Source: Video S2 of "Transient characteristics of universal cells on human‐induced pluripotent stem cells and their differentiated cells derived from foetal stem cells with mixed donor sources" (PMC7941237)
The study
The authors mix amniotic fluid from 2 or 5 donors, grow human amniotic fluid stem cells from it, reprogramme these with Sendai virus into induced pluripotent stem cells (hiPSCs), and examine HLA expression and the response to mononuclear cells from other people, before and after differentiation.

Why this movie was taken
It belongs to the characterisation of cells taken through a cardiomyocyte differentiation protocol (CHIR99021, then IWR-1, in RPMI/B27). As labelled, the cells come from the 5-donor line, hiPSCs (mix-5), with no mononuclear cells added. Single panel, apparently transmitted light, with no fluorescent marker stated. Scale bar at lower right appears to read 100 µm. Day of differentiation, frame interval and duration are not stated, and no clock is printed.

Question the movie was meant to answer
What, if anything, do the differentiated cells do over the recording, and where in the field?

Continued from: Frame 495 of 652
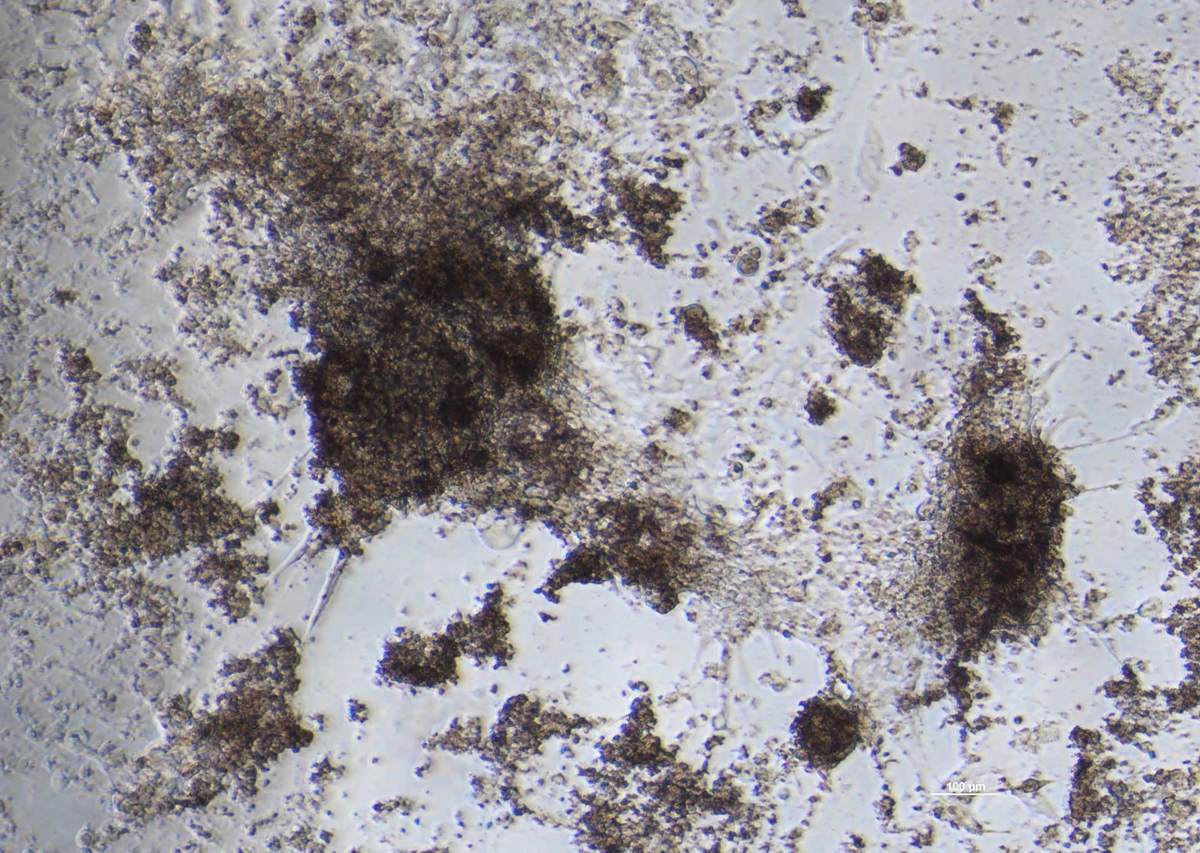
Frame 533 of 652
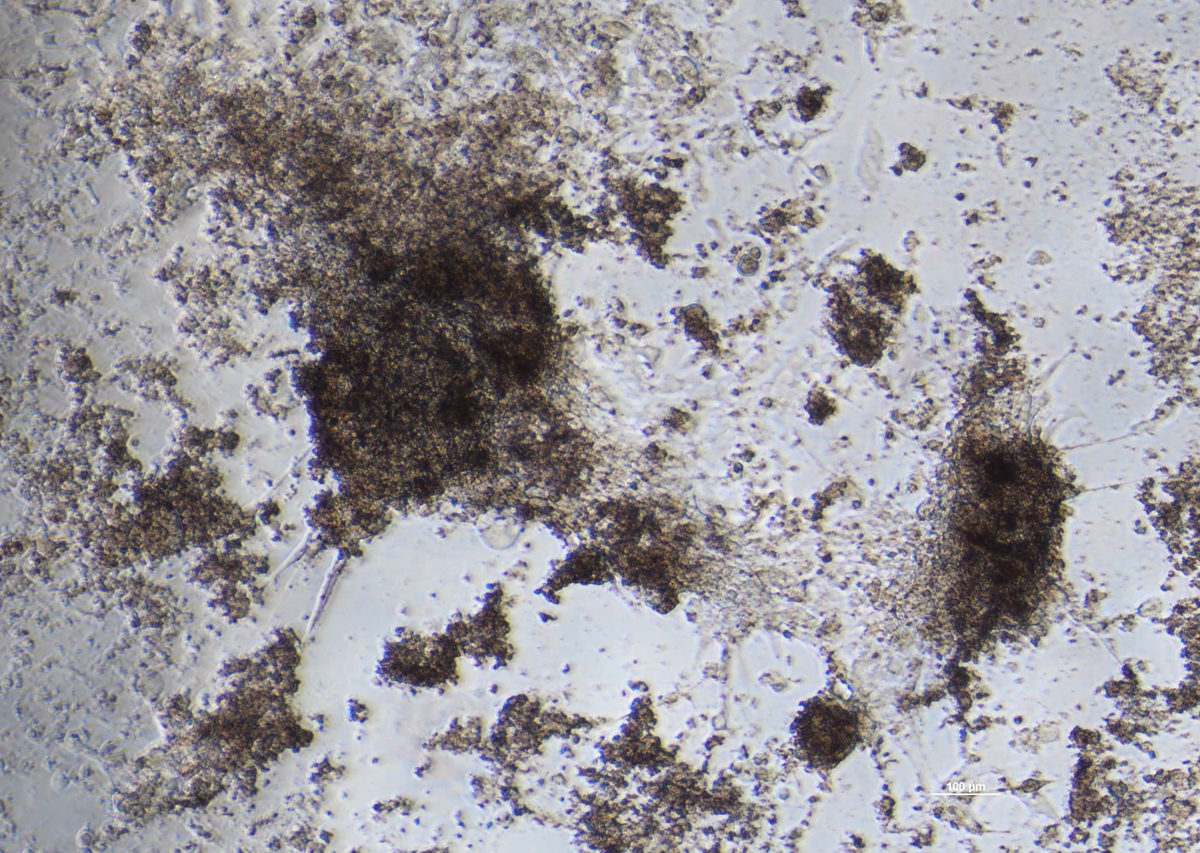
The tissue completes its tenth beat and then rests. The contraction that was just starting at frame 495 is greatest around frames 499 to 503, is mostly released by frames 507 to 511, and leaves both masses and the bridge at rest to frame 533.

The large mass's interior loses and regains its fine texture as the muscle shortens and relaxes. The tissue beside the pale seam is carried toward the rounded lobe and back, and the corner and flank strands move with it, so this is displacement and not merely a change of contrast. Compression also softens the grain at fixed intervals, but those changes occur at rest too and move nothing.

Shortening compacts the tissue toward an interior region of each mass while its fringe of processes is stretched. That pattern fits many cardiomyocytes pulling together against elastic attachments. The beat is the same size as earlier ones, which argues against fatigue or rundown over the recording so far.

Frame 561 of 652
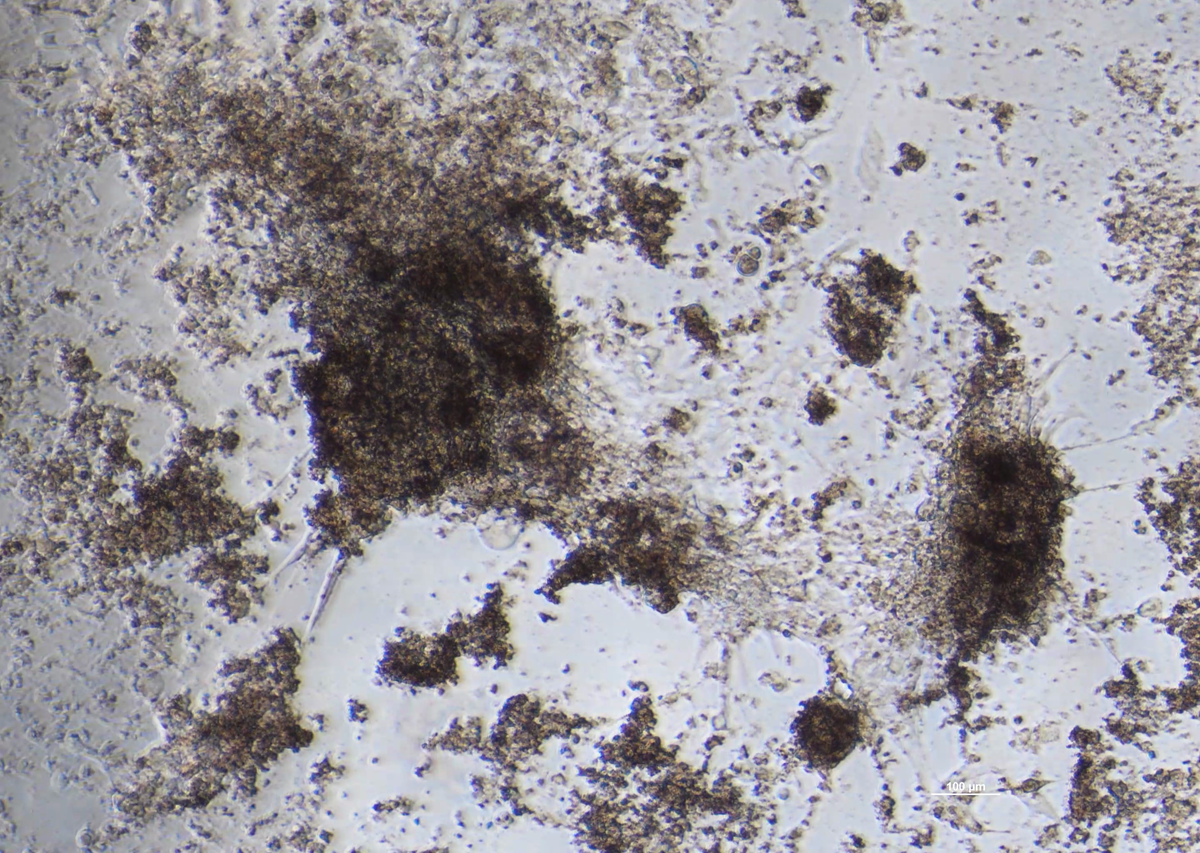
The tissue beats an eleventh time, starting near frame 548. Both masses and the bridge shorten together, and at frame 561 the large mass is almost back while the smaller mass still holds about 40% of its shortening. The size of the movement has stayed nearly constant through the recording, within about a tenth at the large mass's corner, so each excitation probably recruits the same cells.

Slower behaviour is not seen. Between beats neither mass compacts or spreads, and no process extends or retracts lastingly; each returns to its former length. If playback is near real time, that is expected, because crawling and tissue remodelling usually take minutes to hours. A time-lapse is unlikely: the shape of these twitches, with a rise over a few frames and a release over about ten, fits cardiac contraction filmed at ordinary video speed.

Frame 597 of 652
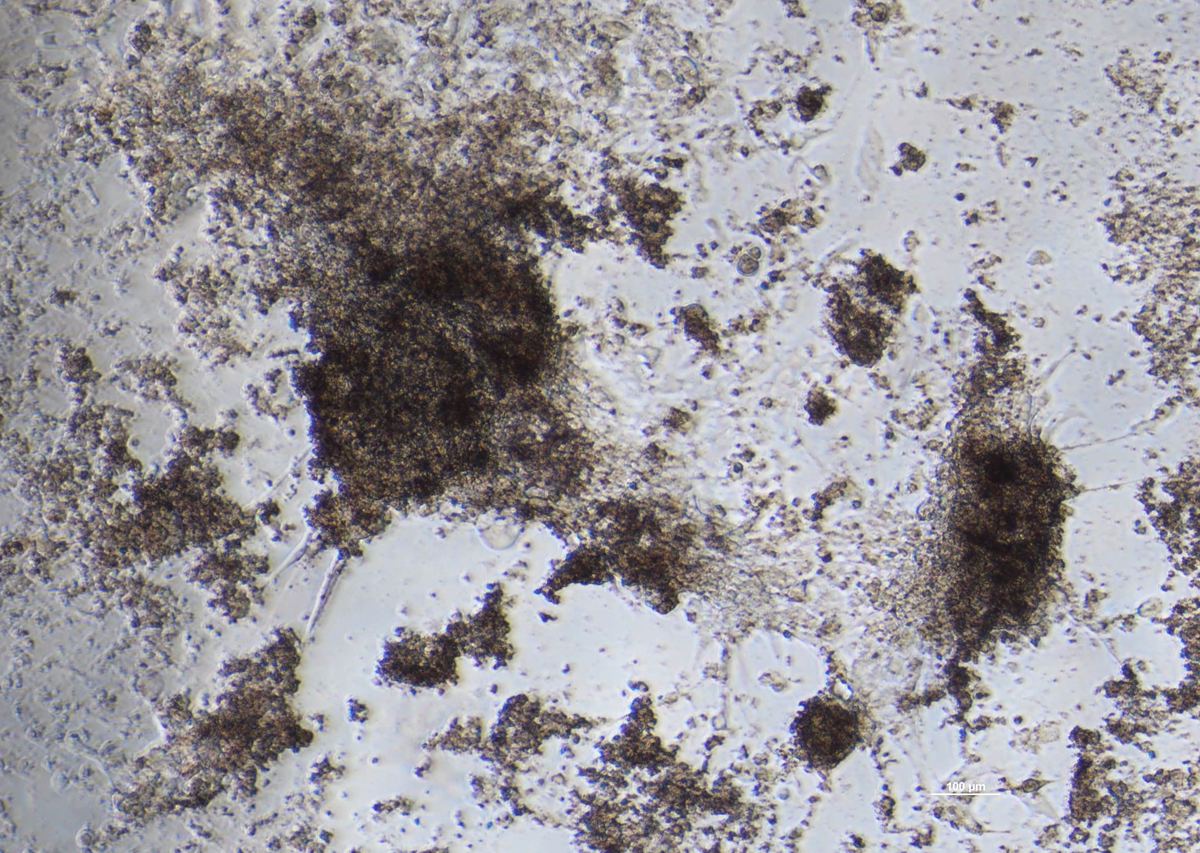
The tissue finishes its eleventh relaxation and rests. At the start of the interval the smaller mass is still drawing out to its resting length, which it reaches by about frames 565 to 567. From then to frame 597 neither mass nor the bridge contracts.

The oblique dark crease in the smaller mass's dense body looks somewhat more distinct during the rest, but the mass's outline, apron and far-flank processes do not move. A crease that changes while its borders stay in place is better explained by relaxation being complete and the grain sharpening in a still picture than by shortening. The crease may be a fold between packed cell layers, but that is a guess.

The late release again belongs to the smaller mass alone. Repetition over many beats makes it a real difference between the masses and not an accident of one beat; slower calcium handling or a different elastic load are the likeliest causes.

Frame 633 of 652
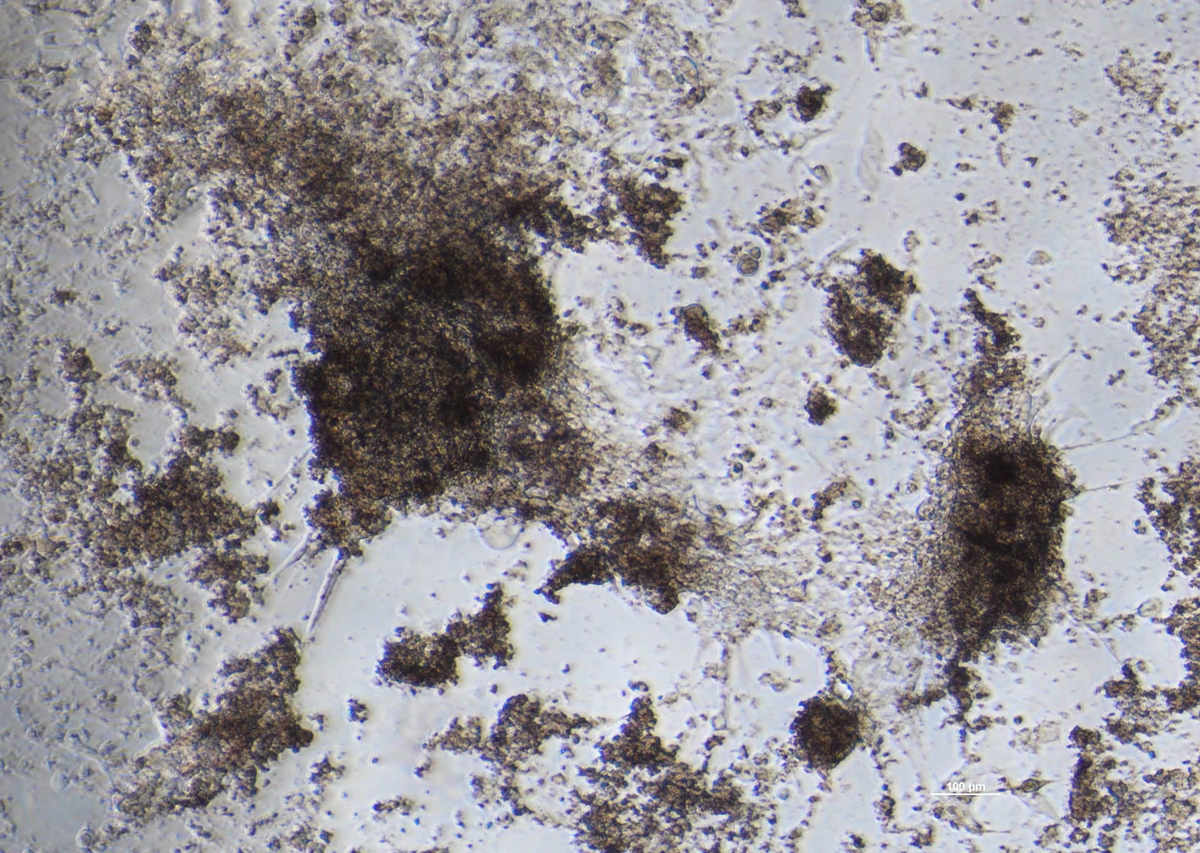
The tissue beats a twelfth time, starting near frame 602, greatest around frame 607 and relaxed by about frame 617, then rests to frame 633. The large mass's corner moves inward and back, the bridge's free edge moves toward the large mass and back, and the smaller mass shortens from both ends and relaxes a few frames later.

Across the notes so far, the onsets are 52 to 56 frames apart, and the two masses have kept one rhythm in all twelve beats. At an assumed 30 frames per second, that is close to 34 beats per minute. Small variations from one interval to the next are shared by both masses, as coupled tissue would show, although frame timing in the file could add the same variation to both.

This is functional evidence that the differentiated culture contains spontaneously contracting muscle, most likely cardiomyocytes. Cardiac markers such as troponin T would confirm the identity, and calcium or voltage recording would show where each beat begins.

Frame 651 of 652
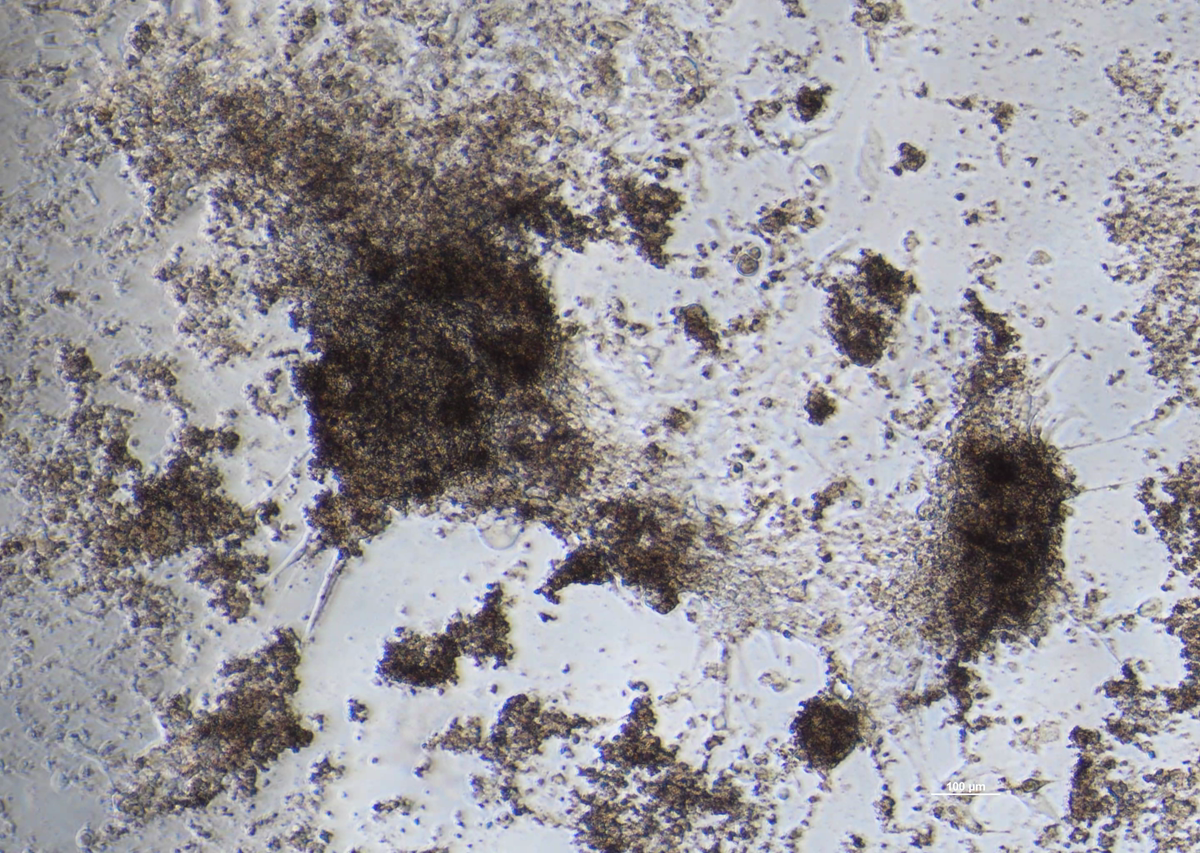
The tissue ends the recording at rest between two beats. From frame 633 to frame 651 the large mass, the bridge with its strand mesh, the thin process below it and the smaller mass all hold their resting positions. This stillness does not show that beating has stopped: the last beat began near frame 602, and at the usual interval the next would be due near frame 655, just after the file ends.

Twelve beats in the recording mean that at least some cells in both masses are alive, have polarised membranes and can cycle calcium and shorten. Not every cell need be muscle. The processes, the apron and part of the bridge may be stromal-like cells towed by it, and many of the loose cells, which never moved, are probably dead or detached. The movement alone also cannot say what fraction of the cells became cardiomyocytes, or how mature they are.

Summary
The tissue beats. Both masses and the bridge between them contract together twelve times, beginning near frames 11, 67, 121, 175, 229, 282, 335, 389, 442, 495, 548 and 602, and rest in between. In each beat the large mass draws its anchored corner about 10 µm inward, the bridge's free edge moves 5 to 9 µm toward the large mass, and the smaller mass shortens by 2 to 4 µm from both ends. At an assumed 30 frames per second, a contraction lasts about 0.4 to 0.5 s every 1.8 s, close to 34 beats per minute. The first looks longer, probably because compression held the picture.

Both masses start within about a frame of each other, but the smaller one relaxes 3 to 5 frames later in every beat that can be timed. Loose cells and unattached clumps stay still, so neither a shaking dish nor flow explains the movement. Pacemaker depolarisation, calcium release and sarcomere shortening, spread by gap junctions, would explain this rhythm; that mechanism comes from other work. The repeated pulls also mean that at least some cells are alive.

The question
The differentiated cells contract rhythmically throughout the recording. The movement involves the large mass, the bridge, the smaller mass and the processes attached to them, and is largest at the large mass's corner. Displacement converges on the interior of each mass, so both probably contain contracting cells rather than one towing the other. The thin part of the bridge is pulled apart between them, and the corner process is stretched by about 6% in each beat. The blister and the large mass's rounded lobe move little because they lie near points where the pulls balance.

The other movie of differentiated cells without mononuclear cells, from the 2-donor line, also shows repeated pulsed movement. Cardiomyocytes are the likely source here, but no marker confirms it. The frame interval is not stated, so rates in real time remain assumptions.

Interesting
1. The intervals are nearly constant, 52 to 56 frames, and shared by both masses. One dominant pacemaker region could capture the connected tissue. Yet in other work two joined clusters settled on a slower rhythm than either had alone (PMC8178324), so a community rhythm is also possible. I am confident of the regularity, less so of its cause. Calcium or voltage imaging could locate the first cells to fire. Ivabradine, which slows other hiPSC-derived cardiomyocytes (PMC6773847), could test HCN dependence.

2. The masses contract nearly together but relax in sequence. Simultaneous onset favours electrical coupling through the bridge, possibly helped by non-muscle cells, since fibroblasts can link two cardiomyocyte groups (PMC3123623). Mechanical pacing is less likely to act from beat to beat, because entrainment by a mechanical probe took about 15 minutes (PMC5797104). Cutting the bridge would show whether the rhythms separate. Calcium imaging would show whether slower calcium removal explains the smaller mass's late release; elastic load is the alternative.

3. If the label is correct, the starting cells were pooled from five donors, yet this tissue keeps one beat. Cells from several donors might couple electrically, or one donor's clone might dominate. This is speculative. Genotyping troponin T-positive cells from each mass would show donor composition, and connexin 43 staining with dye transfer would test coupling.

